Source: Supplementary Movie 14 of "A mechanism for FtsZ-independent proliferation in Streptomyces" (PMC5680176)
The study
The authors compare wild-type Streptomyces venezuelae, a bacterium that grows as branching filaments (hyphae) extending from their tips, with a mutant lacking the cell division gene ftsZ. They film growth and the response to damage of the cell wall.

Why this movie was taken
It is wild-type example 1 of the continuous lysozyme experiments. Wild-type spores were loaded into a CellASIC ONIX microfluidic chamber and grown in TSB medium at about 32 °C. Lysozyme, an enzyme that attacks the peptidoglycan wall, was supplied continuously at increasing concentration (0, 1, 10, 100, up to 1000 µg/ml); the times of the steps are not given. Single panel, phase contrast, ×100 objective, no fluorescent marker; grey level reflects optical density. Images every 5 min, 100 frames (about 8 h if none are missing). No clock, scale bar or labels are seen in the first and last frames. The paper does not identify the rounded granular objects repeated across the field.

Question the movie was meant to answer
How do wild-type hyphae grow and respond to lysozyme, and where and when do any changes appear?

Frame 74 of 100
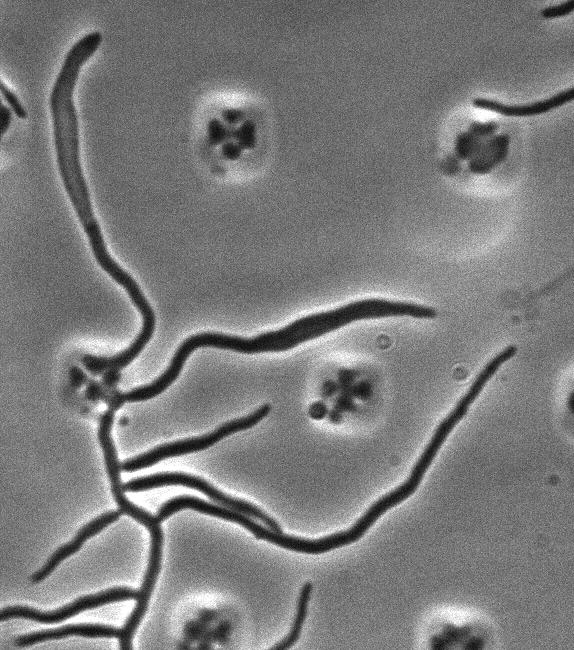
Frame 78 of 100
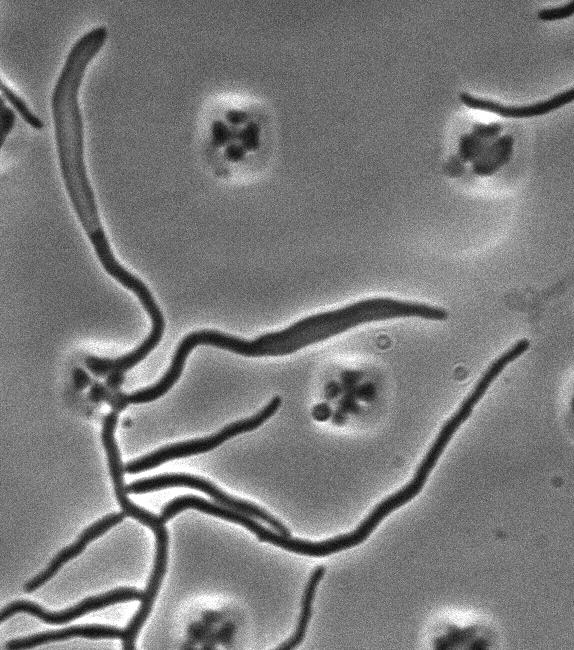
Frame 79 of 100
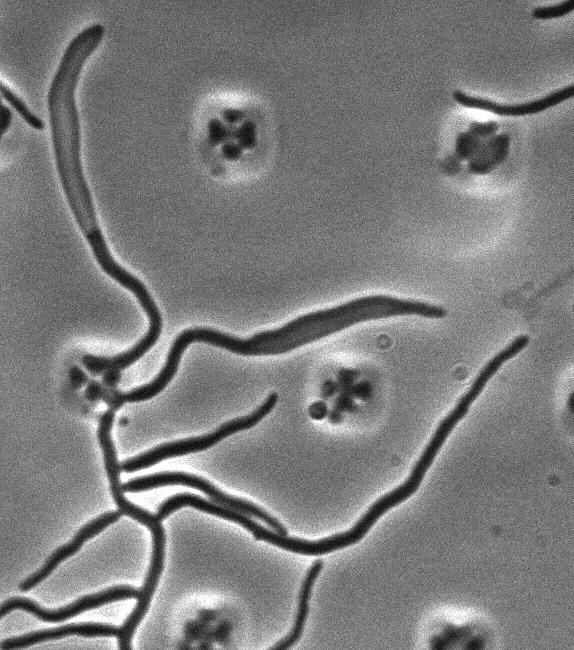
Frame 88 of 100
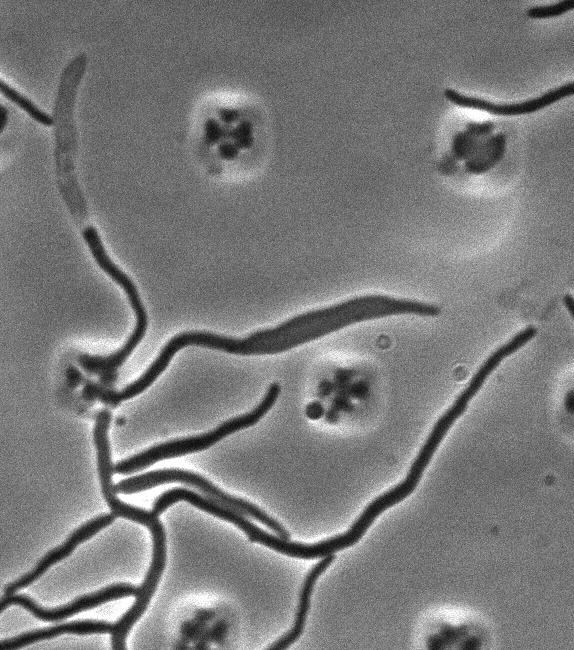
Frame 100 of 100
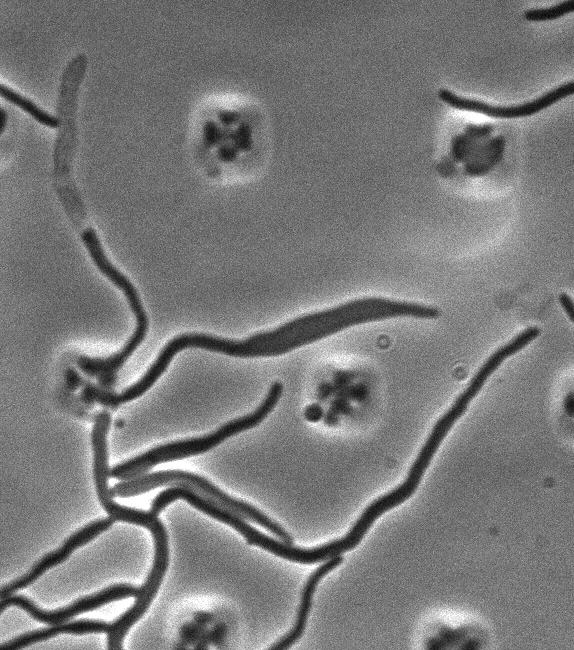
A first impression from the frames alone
Lysis stops at a sharp, durable boundary within one hypha. Seen: a pale/dark limit is already present by about frame 70, persists through the rupture at frames 79–80, and the older side stays dark and blunt to frame 100, about 100 min. Established: vegetative hyphae form FtsZ-dependent cross-walls, and cross-membranes have also been reported. Inference: a sealed partition, probably a cross-wall, limits loss of cytoplasm to one compartment, giving vegetative septation a survival role. No septum is resolved, and rapid plugging after damage is not wholly excluded, although the limit existed before rupture.

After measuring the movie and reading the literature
Cross-wall probably confines lysis to one compartment
When lysozyme burst the tip of one Streptomyces filament, the damage stopped at a fixed line already faintly visible before the tip changed, most likely a cross-wall, and the paper itself shows this same filament with an arrow at that line.

What cannot be tested here comes first. This movie has no membrane dye, wall label or diffusing marker, so the make-up and sealing of the limit remain inferred.

The observation is real in the one hypha that ruptured. Its two sides match at frame 62. The tip side then swells and pales to 0.74 of background at frame 79 and 0.83 at frame 100, while the older side stays between 0.33 and 0.44. The change is 2-4 pixels wide from frame 72. At rupture the tip compartment shortens by about 21%, but the limit moves only about 4 pixels and then stays. Drift does not explain this.

A faint stationary band lies at the same place in frames 46-61, in both early/late and odd/even averages, though it is weak in single frames. That argues against plugging after rupture. In the second wild-type movie both ruptured hyphae scored also stop at sharp limits, making 3 of 3. However, the one examined closely shows no earlier paling and only a notch just before rupture.

The mutant without ftsZ behaves differently in all three movies opened. In Movie 16 dark area falls 64% in one interval. Movies 17 and 18 are less tidy: the first lyses in steps, the second over several frames with a few dark remnants. No lasting blunt stump was seen by eye. Importantly, mutant hyphae also swell and pale locally, without cross-walls and without a sharp edge, as does the right-hand hypha here. Paling alone is therefore not evidence of a wall; the sharp, fixed limit is.

The best reading is a cross-wall present before rupture. A cross-membrane, known to block protein movement in a related species, is not excluded by phase contrast, but the mutant makes it less likely.

The source paper already reports this. Figure 2h shows this hypha with an arrow at this limit, and the text calls it a presumptive cross-wall that limited lysis, over ten wild-type movies. Supplementary Figure 5 adds mutant collapse and one rare surviving mutant branch. SepX work links missing cross-walls to frequent lysis. What is left is a timing detail from one hypha. The first reader's observation and interpretation hold, but the finding is the authors' own.

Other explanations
1. Cross-membrane without wall (about 0.07). For: impermeable ones are reported in S. coelicolor by FRAP, and phase contrast cannot exclude one. Against: they are reported as FtsZ-independent, yet ΔftsZ hyphae here do not stop lysis at sharp limits in 3 movies.
2. Plugging or resealing after damage (about 0.03). For: the lysozyme step times are unknown, the early band is weak in single frames, and Movie 15 shows no early band. Against: in the main hypha the sharp limit precedes rupture and stays put.
3. Uneven wall weakening with continuous cytoplasm (about 0.01). For: ΔftsZ and the right-hand hypha swell and pale locally. Against: those changes are gradual; here the change is 2-4 px wide and contents are lost on one side.
4. Focus or drift (under 0.01). Against: background and neighbours unchanged.

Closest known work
PMC5680176 (opened; source and nearest): same movie, hypha, arrowed site, conclusion and ΔftsZ contrast. Left as new: only the timing of the limit, the slow paling and the 21% recoil, in one hypha.
PMC8748795 (passages opened): S. venezuelae without SepX lacks cross-walls and lyses frequently; no lysozyme time-lapse in the passages read.
PMC4909990 (passages opened): S. coelicolor cross-membranes can block GFP exchange; the main rival.
PMC4990651 (passages opened): about 1 µm dye-impermeable segments in young S. coelicolor hyphae; different scale and test.

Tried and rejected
Correction: the movie I first called 'Movie 20' is file MOESM20, Supplementary Movie 18 (ΔftsZ, continuous, up to 10 µg/ml); it is now viewed.
Sigmoid fits before about f70 were unstable. Tip tracing failed after rupture and at f77 (258 px), so tip positions are approximate. The maximum-gradient comparison for the right-hand hypha picked up the edge at its base, not the pale limit, so it is not used; only its profile and image are. Dark-pixel counts include growth and crude pillar masking; only one-step falls are compared. In Movie 18 falls continue over frames 103-107 (23, 71, 46, 29%), so collapse spans several intervals, and small dark remnants persist. In Movie 17 two 23% steps hit different hyphae. The mutant movies therefore do not all show a single step. Sharpness was not measured numerically in ΔftsZ.

